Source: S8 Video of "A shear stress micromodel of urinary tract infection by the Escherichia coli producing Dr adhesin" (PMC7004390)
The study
The authors pass suspensions of E. coli carrying Dr fimbriae through a parallel plate flow chamber over layers of human T24 bladder cells, and test how flow (shear stress) and the surface shape of the cell layer affect bacterial attachment.

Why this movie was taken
It documents the rough cell layer used as a model surface. T24 cells were grown beyond confluence so that single cells or groups of cells bud from the layer; the paper describes budding cells as roughly half-spherical, 20-30 µm across. It is a single-panel, greyscale transmitted-light view inside the flow chamber, with no fluorescent marker; the caption mentions no bacteria. During filming the medium was gently pushed forward and backward. Playback is accelerated 30-fold; no clock is printed and the frame interval is not stated. Scale bar 50 µm; the field is about 700 by 520 µm.

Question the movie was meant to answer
What does the overgrown layer look like, and how do the budding cells and the cells around them behave when the medium is gently moved back and forth?

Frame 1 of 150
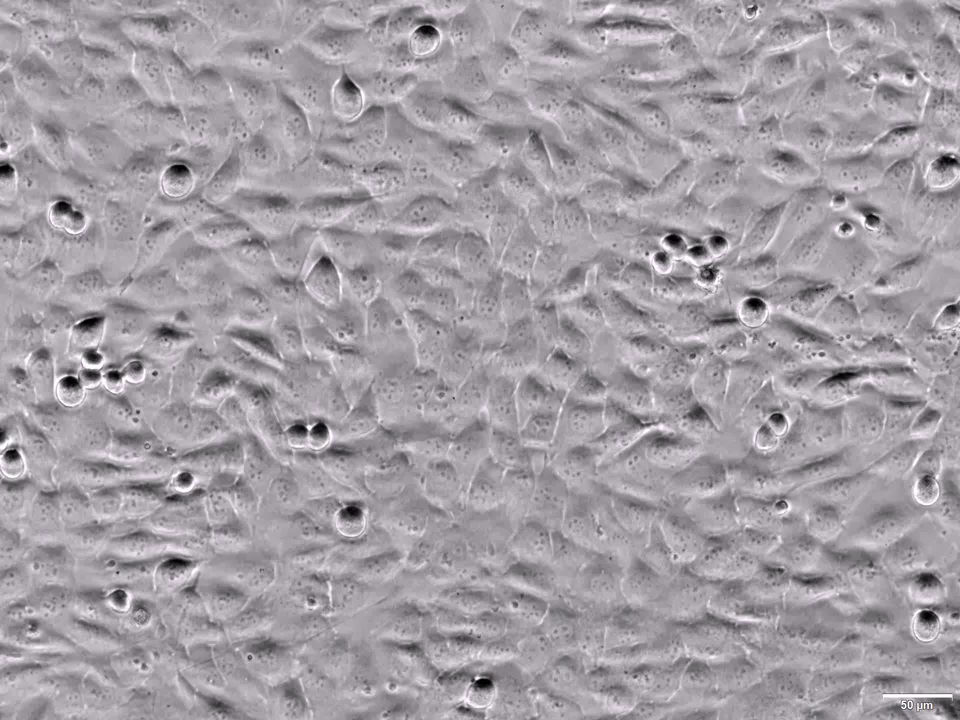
T24 bladder carcinoma cells have covered the chamber floor and kept growing past confluence, so the surface is now a closed sheet with cells standing up from it. In the sheet, flattened polygonal to spindle-shaped cells abut one another with no obvious bare gaps, and many show a nucleus with dark spots, probably nucleoli. Adherent cells like these normally stay flat by gripping the substrate through integrins and their neighbours through junctions; crowding, division or death can loosen that grip and let cortical tension round a cell up.

Rounded cells sit on this sheet singly, in pairs and in clusters. The larger ones are about 20 µm across, fitting the described buds, and their steep, refracting sides give them strong contrast. Some of the pairs could be daughters of a recent division, and one ragged, dark cell beside a cluster is probably dying. A few teardrop-shaped cells taper to a point, suggesting that they are still tethered.

Moving the medium back and forth will pull hardest on these protruding cells, because they reach into faster fluid than the flat sheet does. It therefore tests whether they are anchored, swaying or rolling in place, or merely resting there. One frame cannot yet tell which.

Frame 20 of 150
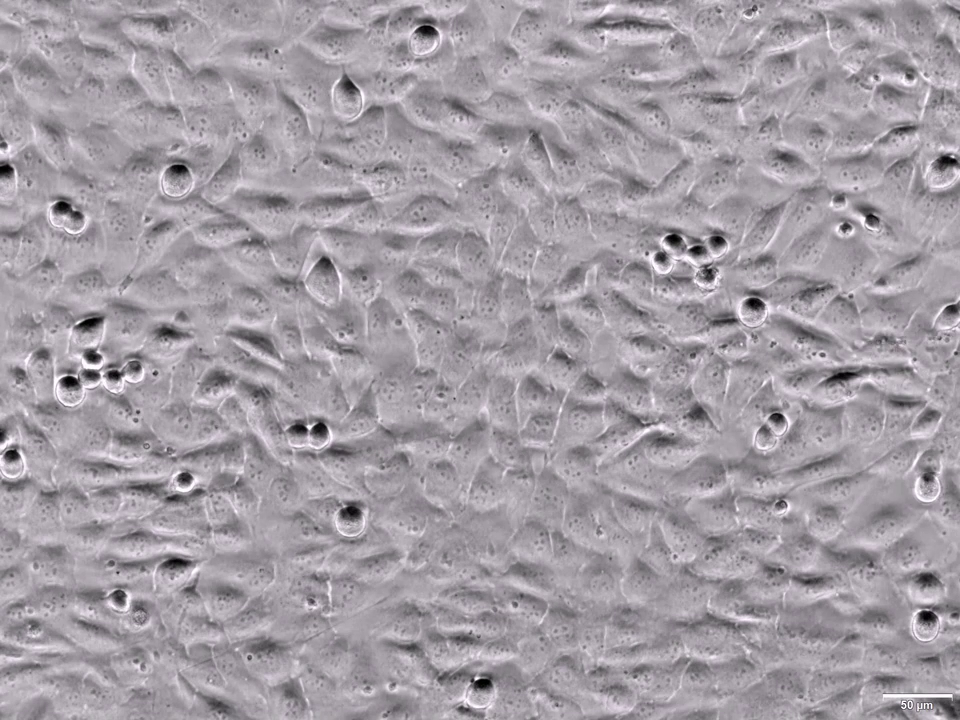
One rounded cell near the edge of the field is loosely held, and it sways as if moving medium were pushing it. It jumps 2-3 µm toward the flattened cell it touches within one frame step early in the interval and stays there. Soon after, it swings about 3 µm sideways and, in the next step, 4-5 µm back, about a quarter of its diameter; smaller sways follow. The cell remains round and intact while the sheet beneath and beside it stays in register. Small granules lying on a nearby flat cell, probably debris, scatter toward the same side as the large swing and are back a step later. Fluid drag on a body with a narrow, flexible attachment would explain such abrupt, reversing movement better than contraction of its own cortex or pulling by the neighbour, which usually act more gradually.

The other buds, pairs and clusters hold their positions to within about 1 µm, including the nearby pair and the large single bud. Most protruding cells therefore seem attached firmly enough to resist the same medium, and the difference in response probably reflects how much adhesion each cell retains. None has detached, and the flat cells keep their contacts.

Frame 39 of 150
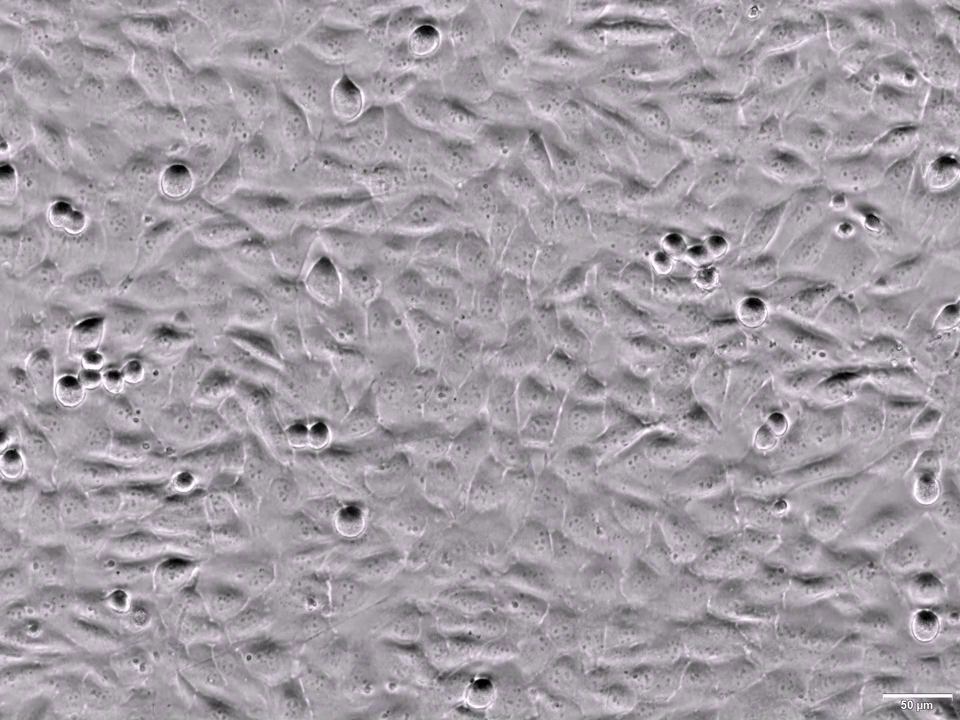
The loosely held rounded cell keeps swaying, now in small regular swings of 2-3 µm from side to side that reverse every one to three frame steps. Across these swings it slips slowly back by 1-2 µm from the flattened neighbour, undoing part of its earlier jump, while its upper part stays at that cell's edge. Swinging without travelling fits a bud on a short, compliant stalk and makes free rolling unlikely.

The granules on the nearby flat cell now separate into small clumps that are pushed to and fro, and late in the interval they move the same way as the bud in most of their larger steps. A shared cause, the medium moving back and forth, explains this more simply than contraction of the bud's actomyosin cortex, which would not move debris on another cell. The slow slip may be different: a small yielding of the contact, a change in the bud's tilt or slow reshaping of the cell could each produce it.

The other buds, pairs and clusters remain in place, and the flat sheet stays closed. Adhesion therefore still outweighs the drag across the layer, with no visible detachment.

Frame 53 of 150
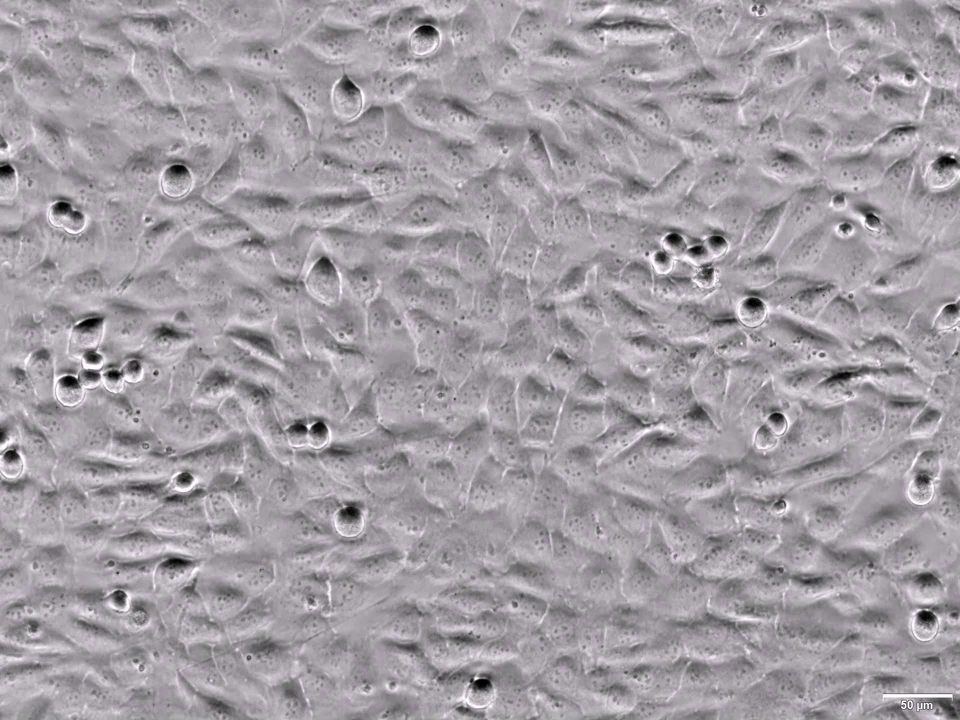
The medium is visibly pushing the loosely held bud from side to side. It sways by 2-3 µm through most of the interval and, in the last frame step, swings about 3 µm away from its usual place. Granule clumps on a nearby flat cell mostly step the same way as the bud, and at the final swing they are thrown roughly 30 µm or more in the same direction. Loose debris travelling far while the bud moves only a fraction of its diameter is what drag on an anchored body should look like, and it makes the bud's own contraction an unlikely driver. The bud stays round and its upper part still meets the flattened neighbour, so it is probably pivoting on a narrow, flexible attachment.

Small bright projections now stand clear on the side the bud left. They could be strands or retraction fibres between the cells, but they keep their place on the sheet while the bud moves, so they more likely belong to the edge of a flat cell that the swing uncovers.

The other buds and clusters stay anchored and the sheet remains closed under the same moving medium, so the looseness belongs to this cell's contacts rather than to the layer.

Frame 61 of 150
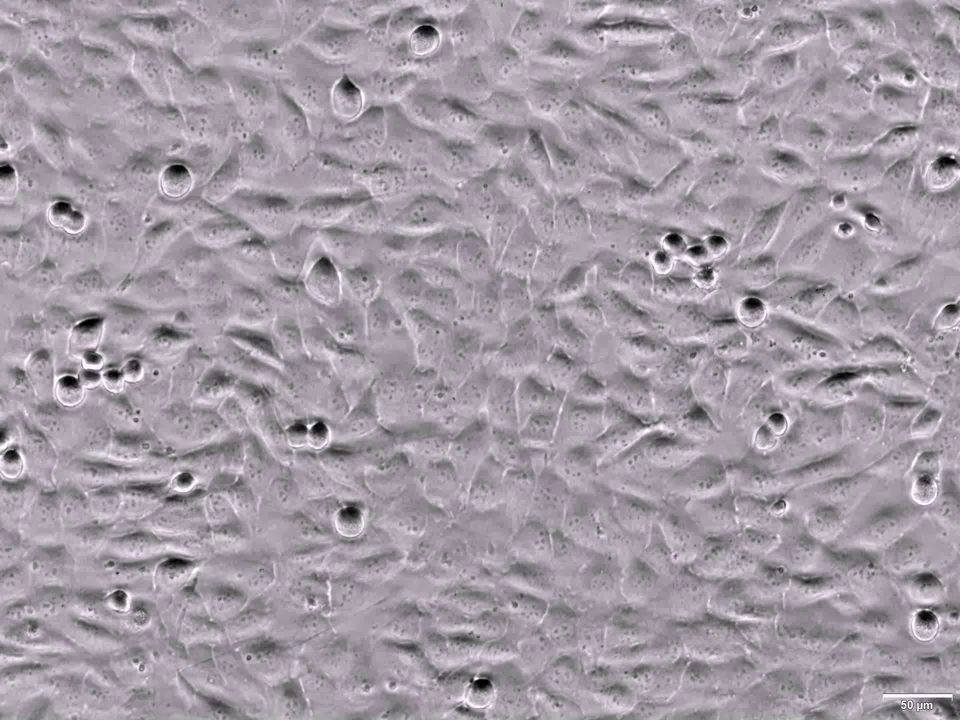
The push ends and the loosely held bud swings back. It moves about 3 µm toward the side it had just left, all of it in the first frame step, and then stays within half a micrometre of that place. The granule clumps return with it in the same step and afterwards only creep by about 4 µm, so the medium itself seems to have fallen almost still. The bud could have been carried back by reversed flow, by recoil of an elastic attachment, or by both; that it then rests without drifting shows that the contact was not failing. Cortical contraction or crawling by the neighbour would usually act more gradually and would not carry debris along.

The upper part still meets the flattened neighbour, and the body again lies close to the small projections, partly covering them.

The other buds, pairs and clusters stay in place and the sheet remains closed, so only this contact is visibly compliant.

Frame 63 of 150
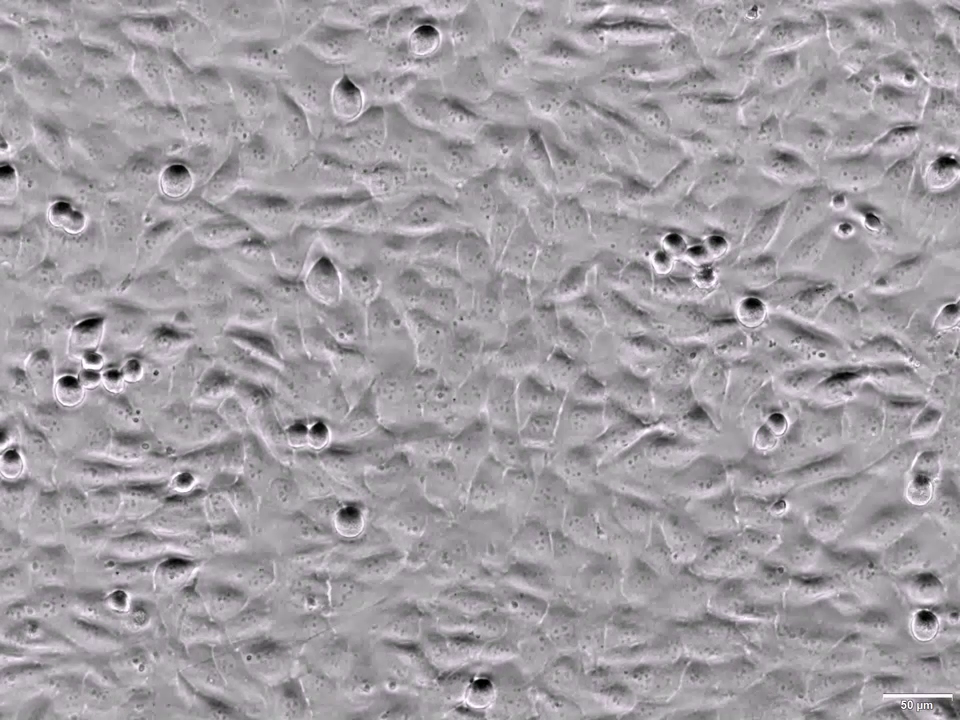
The loosely held bud swings sideways again, moving 3-4 µm back toward the side it reached in its previous large swing. It stays still at first, then shifts within a single frame step. The granules on the nearby flat cell, almost still until then, are disturbed in the same step, so a new push of medium is the likely cause. They move toward the opposite side, however; the flow may be reversing faster than the frames can follow, or it may differ between the two places.

Going out, back and out again along nearly the same line suggests a round body pivoting on a flexible tether. The whole image also changes tone at this step, so the video may exaggerate the abruptness. The small bright projections stand clear of the body again as it moves off them, while keeping their place on the sheet. The bud's upper part still meets its flattened neighbour; its interior looks different, so some tilt or slight roll remains possible.

The other buds and clusters do not visibly move, and the sheet stays closed; their anchorage evidently resists the same medium.

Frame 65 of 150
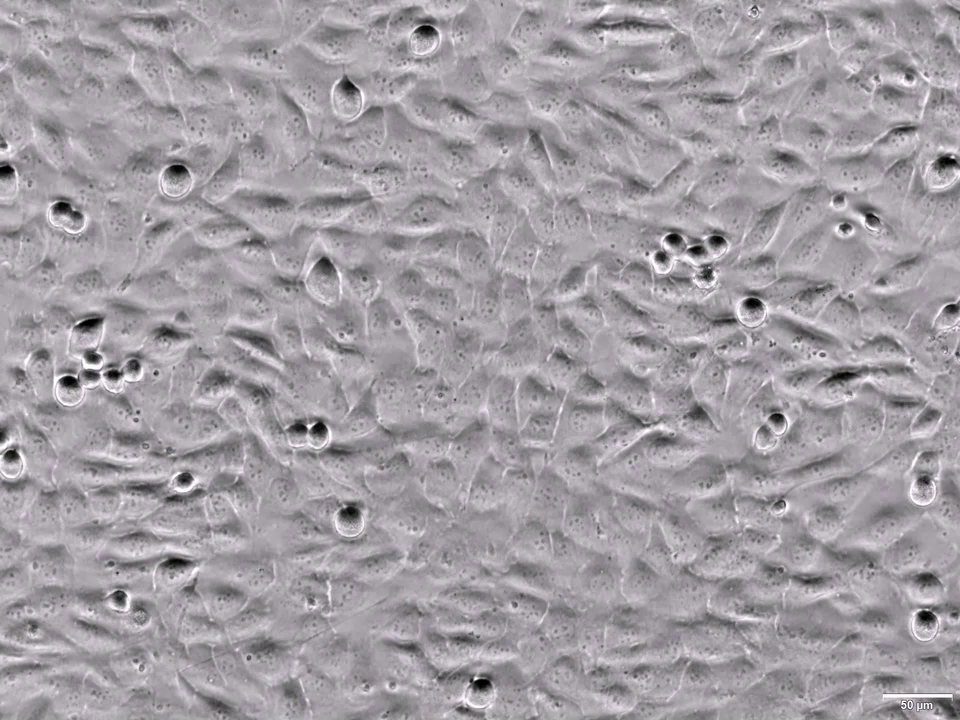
The loosely held bud swings back yet again, and this time it changes direction from one frame step to the next. It first returns about 4 µm toward its starting side, then gives back 1-2 µm, leaving a net shift of 2-3 µm. Actomyosin contraction or pulling by the neighbour would be unlikely to reverse so abruptly and repeatedly, so drag from the pulsed medium on a compliant tether is now the better explanation. The second, smaller movement could be elastic recoil or the next push of medium. If the bud sways this fast, the frames may catch only some positions of a continuing oscillation.

The bud's free lower part moves more than its joint with the flattened neighbour, as pivoting would produce. The small projections again lie close to its rim. Its interior looks more evenly granular, which could mean slight tilt or rotation.

The other buds, pairs and clusters do not visibly sway, so their attachments must be broader or stiffer, and the surrounding sheet stays closed.

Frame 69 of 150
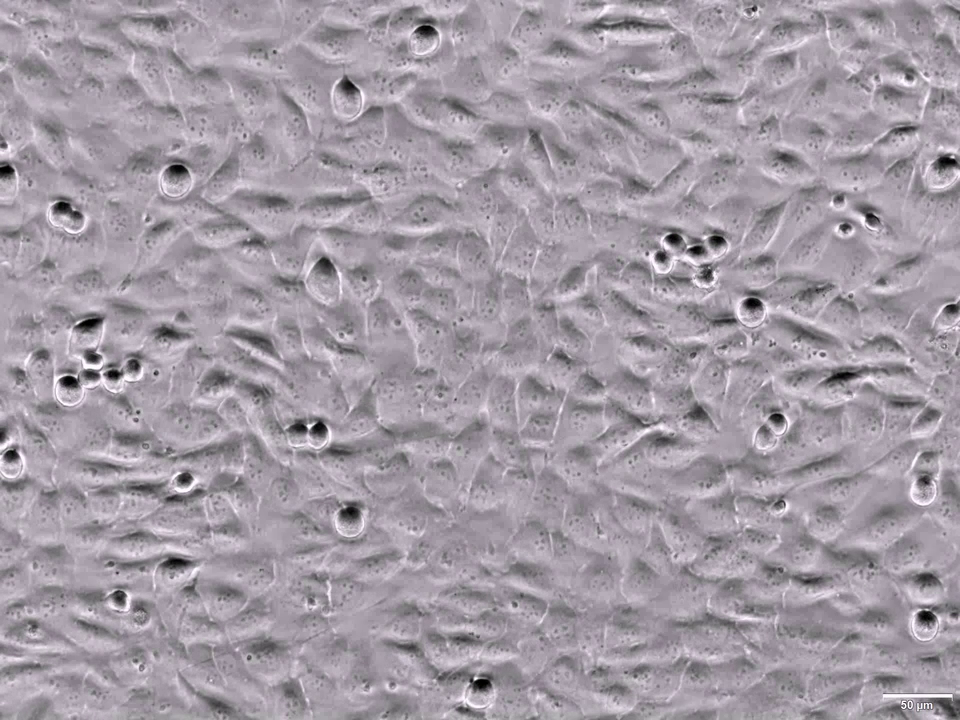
The loosely held bud has come to rest. It stays within about 1 µm of where its last swing left it, still round and still joined at its upper part to the flattened neighbour, with the small projections close to its rim. Its granular interior shifts only slightly, too little to show rolling, and the tone change across the whole image could account for it.

This pause weakens my earlier idea of a continuing fast oscillation, because a bud still swaying that way should be caught at varied positions. Separate pushes of medium with quieter periods between them fit better. If the medium is nearly still now, this may be close to the tether's unloaded position, but steady drag balanced by tether tension could also hold it here. After several swings the contact has not visibly given way.

The other buds, pairs and clusters keep their places and the sheet stays closed, so this interval does not test their anchorage further.

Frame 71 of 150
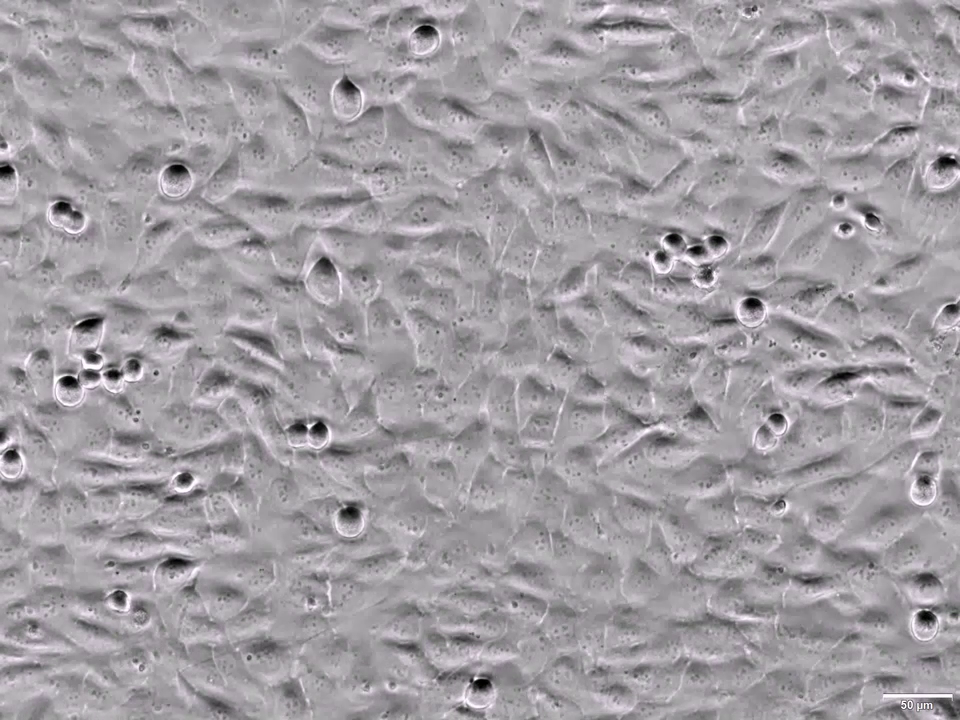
The loosely held bud stays at rest. Its outline, its joint with the flattened neighbour and the small projections at its rim all keep their positions to within about 1 µm, so no push of medium large enough to tilt it is evident. This prolongs the pause and fits separate pushes with quiet periods between them, although steady drag balanced by tether tension would look the same.

The image tone changes here without the bud shifting, which suggests that the earlier swings were real movements and not products of such a step. The bud's interior does look different, with a more sharply bounded dark cap, so my earlier hints of tilt or rotation based on interior texture alone deserve less weight.

The other buds, pairs and clusters, including the ragged, probably dying cell, also hold their places, and the sheet remains closed.

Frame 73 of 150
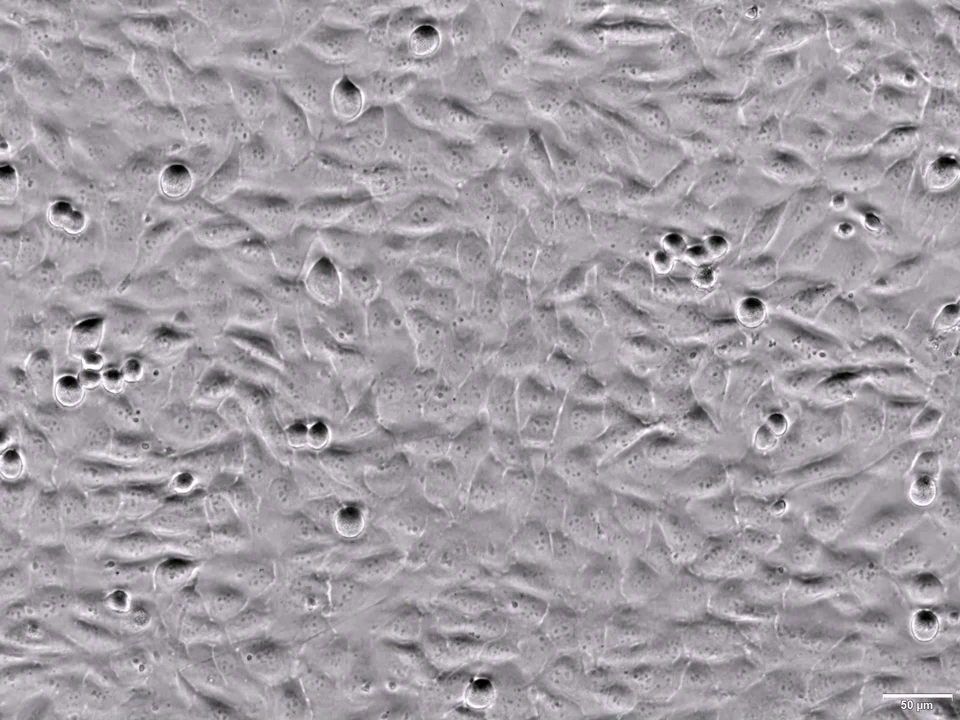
The loosely held bud remains essentially at rest on its tether. Its free lower part lies less than 1 µm to one side, while its joint with the flattened neighbour stays put. That is the pattern a slight pivot would give, but the shift is far smaller than the earlier swings and coincides with another tone change across the image, so I would not count it as a response to flow. The small projections still lie by its rim. Its dark cap cannot tell us about rolling, because every rounded cell is shaded on the same side by the relief contrast and would stay so if it turned; its fixed position is the better sign that the contact holds.

The quiet period therefore continues, and this interval alone cannot separate slack medium from weak, steady drag that the tether balances. The other buds, the pairs, both large clusters and the teardrop-shaped cells keep their positions and contacts, and the flat sheet remains closed, as expected if no strong push of medium is acting.

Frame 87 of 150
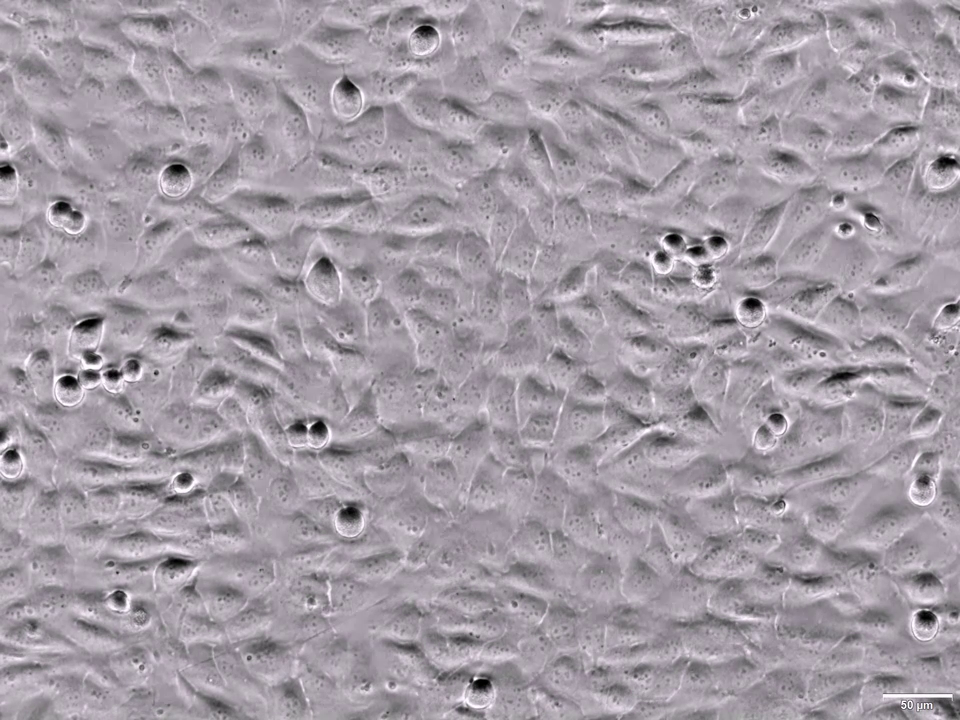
The loosely held bud is still at rest, and this longer interval shows that its tether is not slowly giving way. A failing contact or a sustained cortical contraction would be expected to build up displacement, yet the bud only wobbles by about 1 µm around one place. It remains round, with its upper part at the flattened neighbour and the small projections still near the joint. The earlier abrupt swings therefore look like responses to separate pushes of medium, with the attachment surviving them. Debris granules resting on a nearby flat cell stay within a few micrometres over the same interval, where before they were thrown about, so the medium is probably almost still. That favours a slack tether over steady drag.

The other single buds, pairs, teardrop-shaped cells and both clusters also hold their positions, with no visible detachment. The flat cells keep their contacts and do not visibly migrate, as is common in crowded epithelial layers. Without a visible push, their stillness adds little evidence about how strongly they are anchored.

